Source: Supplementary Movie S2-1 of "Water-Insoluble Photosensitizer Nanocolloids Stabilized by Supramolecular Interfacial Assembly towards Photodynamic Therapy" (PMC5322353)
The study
The authors make nanoparticles of the water-insoluble photosensitizer Chlorin e6 (Ce6), coated with a film of tannic acid and ferric iron, and test them for photodynamic therapy, in which light excites a photosensitizer to produce reactive oxygen species. Tests use cultured MCF-7 human breast cancer cells and tumour-bearing mice.

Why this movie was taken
To follow the shape of living MCF-7 cells in real time while they are irradiated (635 nm laser in the related figure) after culture with the nanoparticles (12 h according to the text). A separate movie, S1, shows control cells under irradiation. The supplement describes Video S2 as bright field on the left and fluorescence on the right; this file is a single bright-field view, taken to be the left half, with no fluorescent marker visible. Imaging was on a confocal microscope with a 60x oil objective. There are 120 frames; the frame interval, total duration and scale are not given, and no clock or scale bar is visible in the frames supplied.

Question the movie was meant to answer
Does the morphology of nanoparticle-treated cells change during irradiation, and if so, how and when?

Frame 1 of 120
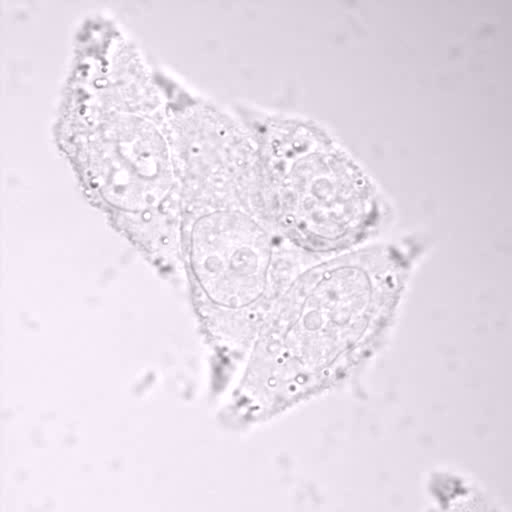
Four MCF-7 cells sit in a cohesive island, as these breast-cancer epithelial cells usually do; other work shows that E-cadherin junctions hold such islands together while actin and substrate adhesions keep each cell spread. Here the cells are still flat and closely apposed, with thin, continuous borders and pointed corners anchored to the substrate, and no large blebs protrude from their edges. Smooth nuclear envelopes enclose rounded nucleoli, most clearly in the central cell, so the nuclei are neither shrunken nor fragmented. In the upper-left cell, irregular bright patches over the nucleus could be nucleoli at another focal height or overlying vacuoles.

The cytoplasm holds fine granules and refractile droplets, probably lipid droplets and endosomes or lysosomes. Dark clumps gather at the cell tips and margins; some may be nanoparticle aggregates, but refractive contrast alone cannot identify them or locate the Ce6.

The experiment asks what happens when light excites that Ce6. It passes energy to oxygen, mainly producing singlet oxygen, which oxidizes lipids and proteins very close to where it forms. If membranes, ion pumps or the cytoskeleton fail, the cells could swell, bleb or retract. For now they look structurally intact, giving a baseline, although normal shape does not exclude early molecular damage.

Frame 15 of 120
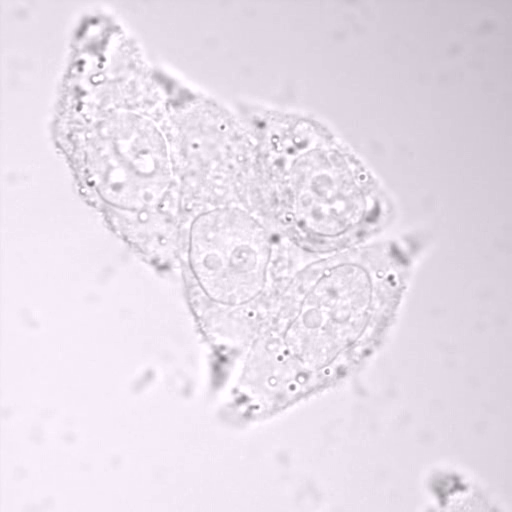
All four cells have begun to swell or spread outward, although the island stays cohesive and no cell blebs, rounds up or retracts. The free margins move away from the nuclei: the upper-left cell's scalloped outer edge, the central cell's free side and the right and lower cells' outer edges all advance in different directions. A shared drift, carrying nuclei, tips and surrounding debris alike, cannot explain that. In the paired fluorescence recording of these cells, the outlined areas are already about 4 to 10% larger than at the start. Some water entry is the likely cause, perhaps because oxidized membrane lipids or ion pumps let in salt; flattening onto the substrate could also widen the outline.

Light is probably acting already. In the paired recording a weak cytoplasmic signal beside the nuclei, probably Ce6, loses about half its brightness over these frames, as a photosensitizer does when excitation bleaches it.

The nuclei stay large, with smooth envelopes and distinct nucleoli, so there is no pyknosis. The lower nuclear envelope becomes crisper while the border with the central cell fades, which changing cell height or focus could produce, so I would not call it junction loss.

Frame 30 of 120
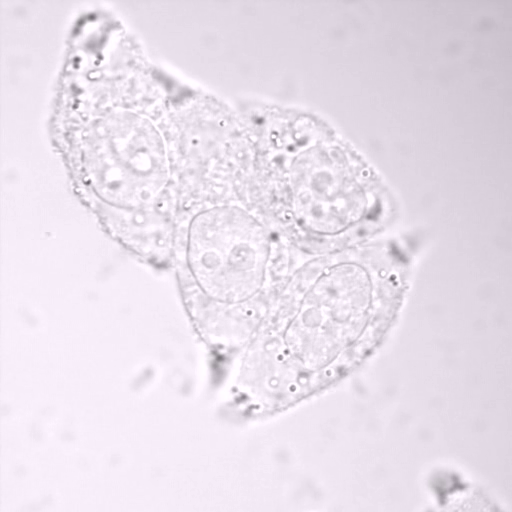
The cells keep swelling steadily without coming apart: their bodies bulge around tips that hold. The upper-left cell's outer margin moves outward one way, while the free margins of the right and lower cells move outward the other way and the central cell's free side fills out beside its nucleus. A whole-field drift would carry everything in one direction, so this divergence is real deformation. In the paired fluorescence recording the outlined areas are now about 8% (central) to 20% (right) larger than at the start. Volume gain is the leading explanation, if oxidized membranes or ion pumps let in salt and water, but cytoskeletal relaxation could contribute, and outlines alone do not give volume.

The cell edges also become smoother: the central cell's ragged free side is now a thin, crisp line. In other cells, swelling is accommodated partly by unfolding microvilli (PMC4355067), and that probably happens here.

The nuclei keep smooth envelopes and distinct nucleoli, and no blebs emerge. The boundary between the central and lower cells is visible again, so its earlier fading reflected height or focus rather than loss of contact.

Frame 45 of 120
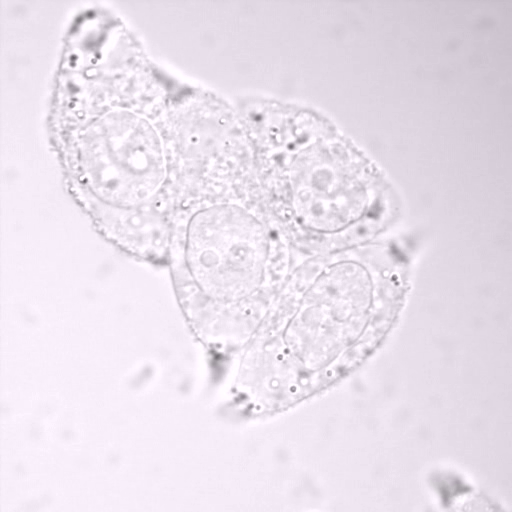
Three cells are still swelling, but the lower cell has just stopped and begun to pull back. Through frame 44 all four free margins keep advancing between tips that hold, and in the paired fluorescence recording the outlined areas have grown by about 13% in the central cell, 20% in the upper-left and lower cells, and 30% in the right cell. Then, between frames 44 and 45, the lower cell's free margin and the droplets behind it jump inward, while the other cells and the debris show no such jump. This is a local event in one cell, not a stage or focus shift.

Gradual enlargement followed by sudden retreat suggests that the lower cell lost whatever was holding its extra volume. The plasma membrane may have become leaky, releasing osmolytes; a burst of cortical actomyosin tension or loss of edge adhesion could also do it. Bright field cannot separate these.

The nuclei change far less than the cells and do not condense, so the swelling is mainly cytoplasmic. Fainter edges on the central nucleus probably reflect altered cell height or focus. No distinct blebs form, and the cells remain in contact.

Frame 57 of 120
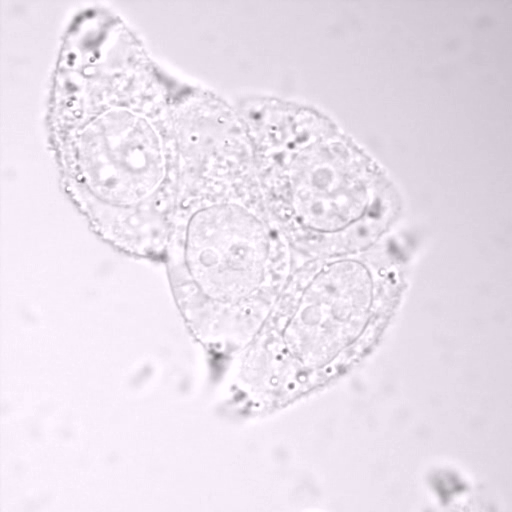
The cells have split into two states: the upper-left, central and right cells are still swelling, while the lower cell keeps shrinking after its sudden reversal. Its free margin and droplets moved inward fast at first and then more and more slowly, and in the paired fluorescence recording its outlined area falls from nearly 20% above its starting size to about 3% above. Over the same frames the upper-left cell reaches about 27%, the central cell 17% and the right cell 40% above theirs.

A rapid drop that tapers off is what a swollen cell would do once its membrane leaks and stretched cortex and membrane recoil; active actomyosin tension could follow a similar course. In the paired recording a faint rise of nuclear-dye signal in the lower cell's cytoplasm after its retreat favours a weakened membrane, though the signal is small.

In the central cell, the clear, organelle-poor pocket between nucleus and free edge widens further as that edge bulges. It lies inside the outline, so it is watery cytoplasm or a compartment, not an external bleb. All four nuclei remain uncondensed, and the cells keep their contacts.

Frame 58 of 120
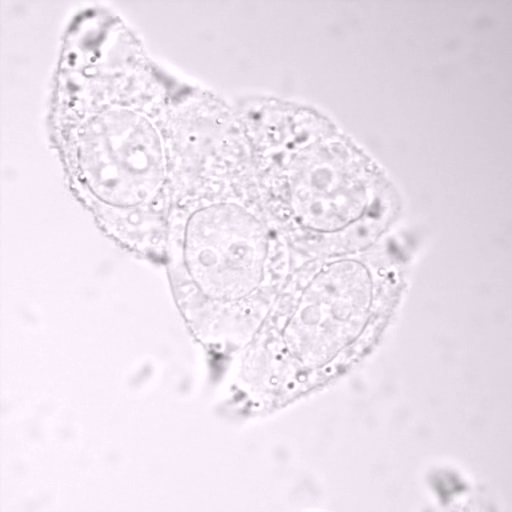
The upper-left cell abruptly stops swelling and shrinks, as the lower cell did earlier. Its scalloped outer margin and nearby granules jump toward the nucleus, while its border with the central cell moves the opposite way, so the cell draws in from both sides. In the paired fluorescence recording its outlined area falls by about 8% in this single step. The central cell is tugged slightly toward it through their intact contact, yet the lower cell and the debris barely move. One cell has therefore changed; a skipped stretch of recording or a stage jump would have affected its neighbours and the background too.

A second swollen cell giving way suddenly, and at a different time, suggests a threshold. Overstretched or oxidized plasma membrane may have begun to leak, letting osmolytes escape so that cortex and membrane recoil. A burst of actomyosin tension after calcium entry, or sudden release of substrate adhesions, could do the same.

The lower nuclear envelope and small rounded vesicles sharpen in the same step, from altered cell height or cytoplasm that bends light less, so I cannot call those vesicles new. The nucleus widens slightly rather than condensing, and no external bleb appears.

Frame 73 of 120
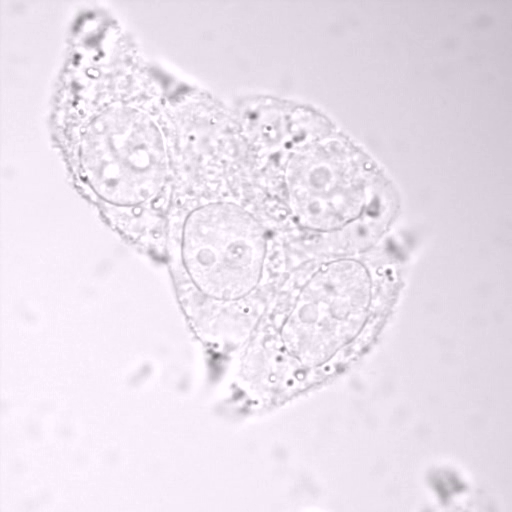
The upper-left cell finishes its collapse from the swollen state: it loses a further 14% or so of its outlined area in the paired fluorescence recording, most of it within four frames, and settles near its starting size. The central cell has also turned, and its free margin slowly draws back. The right cell does the opposite and keeps enlarging, its border with the central cell moving into the space its neighbours give up, so its nucleus and droplets shift that way without the cell tightening. The lower cell holds nearly still. The island is therefore not contracting as one sheet; each cell follows its own course while contacts pass the movement on.

The upper-left cell's outline turns from a smooth line to a ragged one, as excess membrane folds or buckles. Its cytoplasm becomes coarser and stays so, with distinct vesicles, including a pair near the central-cell border. Loss of soluble cytoplasmic material could raise their contrast, as could a change in height or organelle swelling. In the paired recording nuclear-dye signal rises in this cell's cytoplasm after the collapse, which favours a leaky membrane.

The central cell's clear pocket narrows. All four nuclei remain smooth and uncondensed, contacts persist, and no external bleb forms.

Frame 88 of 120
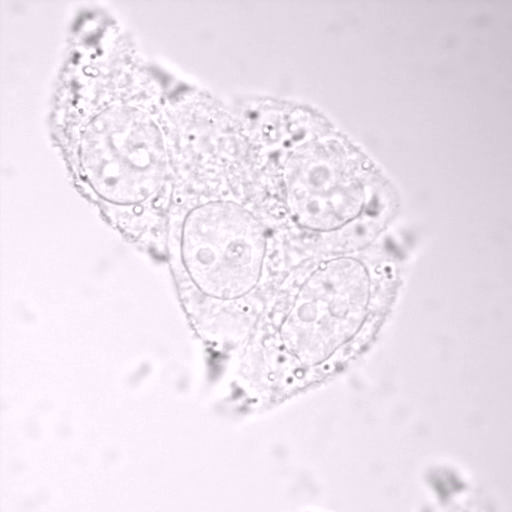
The right cell, the last still swelling, reaches its limit and reverses. Its border with the central cell advances until about frame 80, when its outlined area in the paired fluorescence recording is more than half again its starting size, and then its margins begin to draw back. This reversal is gentler than the jumps in the lower and upper-left cells. All four cells have now passed from swelling to shrinkage, each at its own time, which fits accumulated damage or volume regulation crossing a threshold cell by cell better than a shared change of medium or focus.

The other cells move much less. The upper-left and lower cells hold nearly constant areas, the central cell's free margin retracts a little more, and much of the common shift of their nuclei is field drift.

The right cell's free edge loses its thin, crisp line and looks more granular, as the slackening surface of the upper-left cell did; a small height or focus change could add to this. Paired vesicles in the upper-left cell's tip shift relative to each other, so its contents are still mobile.

The nuclei stay uncondensed and no bleb forms. Shrinkage after swelling need not be recovery, since a leaking cell would also lose volume.

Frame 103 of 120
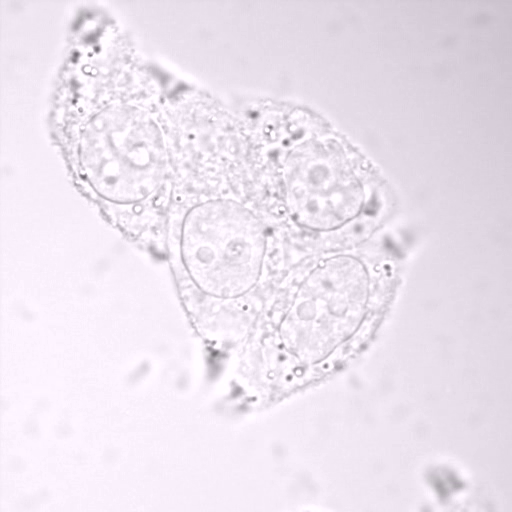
The right cell keeps shrinking while the other three have almost settled. Its free margins draw in, and in the paired fluorescence recording its outlined area falls by roughly another 10%, still leaving it the most enlarged of the four relative to its start. The upper-left and lower cells change by about 1% or less, and the central cell by about 2%. The small shift that nuclei and droplets share with the surrounding debris is mostly field drift, not contraction of the island.

A slow, decelerating loss is compatible with osmolytes and water leaving a swollen cell while membrane and cortex recoil. It could be regulated volume decrease or leakage. In the paired recording nuclear-dye signal keeps climbing in the cytoplasm of the cells that shrank earlier, which favours leakage, although the outline does not show it.

The cytoplasm is not frozen. In the upper-left cell's tip, the paired vesicles separate slightly and neighbouring dark granules rearrange, through either transport or thermal jostling, so this does not prove that motors are still working.

All four nuclei keep smooth envelopes and nucleoli, and no cell blebs or detaches. Intact contacts and shape do not exclude failing membranes or commitment to death.

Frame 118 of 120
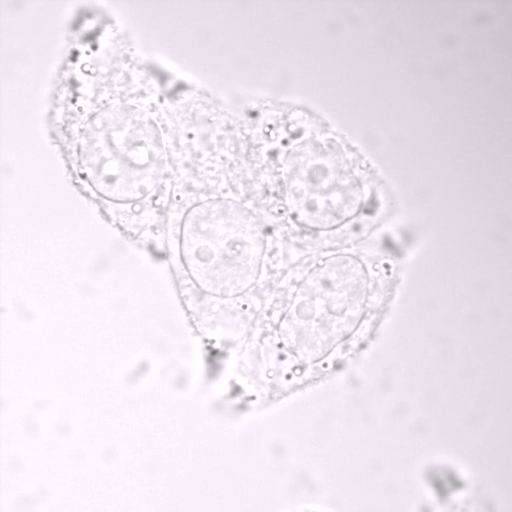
The island has reached a near-steady state. The right cell's decline has slowed to a few percent, and the other cells barely change; the minute shift shared by all four cells and the debris is field drift. In outlined area, the upper-left and lower cells are back near their starting size, while the central and right cells remain about 7% and 30% larger. The upper-left cell stays ragged at its edge and coarse inside, so return to size is not return to the original state.

The nuclei keep smooth envelopes and nucleoli and have not condensed. Contacts and anchored tips persist, and no blebs appear.

Over the movie, then, every cell swelled and later shrank, with abrupt reversals in the lower cell near frame 44 and the upper-left cell at frame 57, and gentler ones in the central and right cells. Swelling before membrane failure is known from other oxidative, necrotic deaths (PMC10657445), and I think it the best reading here, supported by nuclear-dye signal rising in the cytoplasm in the paired recording. Irradiated control cells without nanoparticles keep steady margins in their own movie, which points to the Ce6 particles, although one island of each kind and an unknown light dose make this suggestive only.

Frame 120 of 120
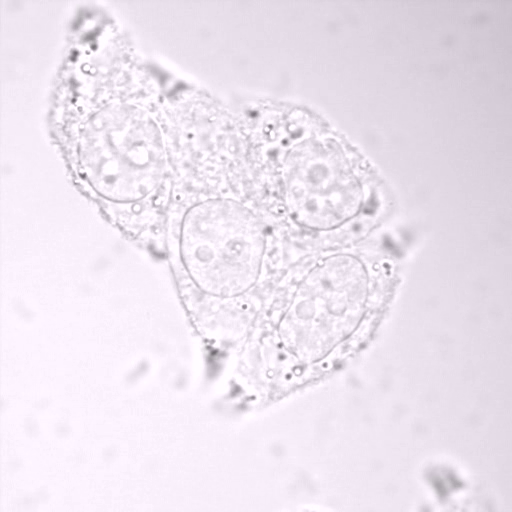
The four cells do not visibly change over these last two frame steps. Their nuclei, borders, anchored tips and most droplets keep the same positions relative to one another. The near-steady state therefore holds to the end: swelling and shrinkage have both run their course, and neither cell volume nor cortical tension is shifting enough to alter the outline. No bleb or nuclear condensation appears.

This stillness does not mean recovery. Substrate adhesions and a cross-linked actin cortex can hold a cell's shape for a while after the plasma membrane, mitochondria or ion pumps fail. If the membranes now leak, salt and water would no longer be held apart from the medium and little force would be left to change cell volume. In the paired fluorescence recording the nuclear dye's cytoplasmic signal is clearly above its level before the cells shrank, which fits such leakage, but the dye is not identified and a brighter or thicker section could add to it. A membrane-impermeant viability dye would be needed to tell whether these cells are dead or committed to die.

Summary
MCF-7 cells hold their shape through cell contacts, substrate adhesions, cortical actin and ion pumping. Light-excited Ce6 should make short-lived singlet oxygen that damages membranes and proteins close by. At frame 1 four cells form a flat, cohesive island. All four then swell steadily while their tips hold and their ragged edges become smooth. One after another they reverse: the lower cell abruptly near frame 44, the upper-left cell abruptly at frame 57, the central cell gently soon after, and the right cell gently near frame 80. In the paired fluorescence recording of the same cells, outlined areas peak at about 1.2 (lower and central), 1.27 (upper-left) and 1.5 to 1.6 (right) times their start. By frame 120 the lower and upper-left cells are back near their starting size, the central cell is about 7% larger and the right cell about 30% larger. The common displacement of nuclei is mostly field drift, but these opposed margin movements are not. Nuclei stay smooth and uncondensed, contacts persist and no distinct blebs form.

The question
Yes, treated cells change shape: they swell from the first frames and then shrink, two of them suddenly, each at a different time. Irradiated control cells without nanoparticles keep steady margins in their own movie. In the paired recording a cytoplasmic signal that is probably Ce6 halves within about 15 frames and is largely gone by frame 45, so excitation probably acts from the start. After the cells reverse, nuclear-dye signal rises in their cytoplasm. The best reading is oxidative membrane injury causing swelling and then leakage, an oncosis-like course, but this is an inference: the channels are not identified, no viability dye is shown, and regulated volume decrease or actomyosin contraction remain possible for some cells. I see no detachment, fragmentation or nuclear shrinkage. "When" can be given only as frame numbers, because frame interval and dose are unknown.

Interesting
1. The cells reverse one by one, although light reaches them together. A threshold crossed at different times, set by Ce6 uptake, membrane reserve or antioxidant capacity, could explain it. The order is certain, its cause is not. Relating Ce6 load to reversal time in many cells, with an impermeant dye, would test it.

2. The nuclei enlarge modestly in section, about 10% in the upper-left, central and lower cells and 20% in the right, mostly after the cell itself stops swelling. A leaky membrane could let cytoplasmic colloids escape and the nucleus relax, or the cell and focal section could change height. Confidence is moderate for the enlargement, low for the cause. Three-dimensional nuclear and cell volumes would settle it.

3. The cell edges go from ragged to smooth during swelling, and become ragged again on the shrunken upper-left cell. In other cells swelling unfolds microvilli (PMC4355067), so surface folds may set how far each cell can swell before it gives way. Confidence is moderate for the texture change, low for the limit. Scanning electron microscopy at matched times, or swelling cells with their microvilli removed, would test it.

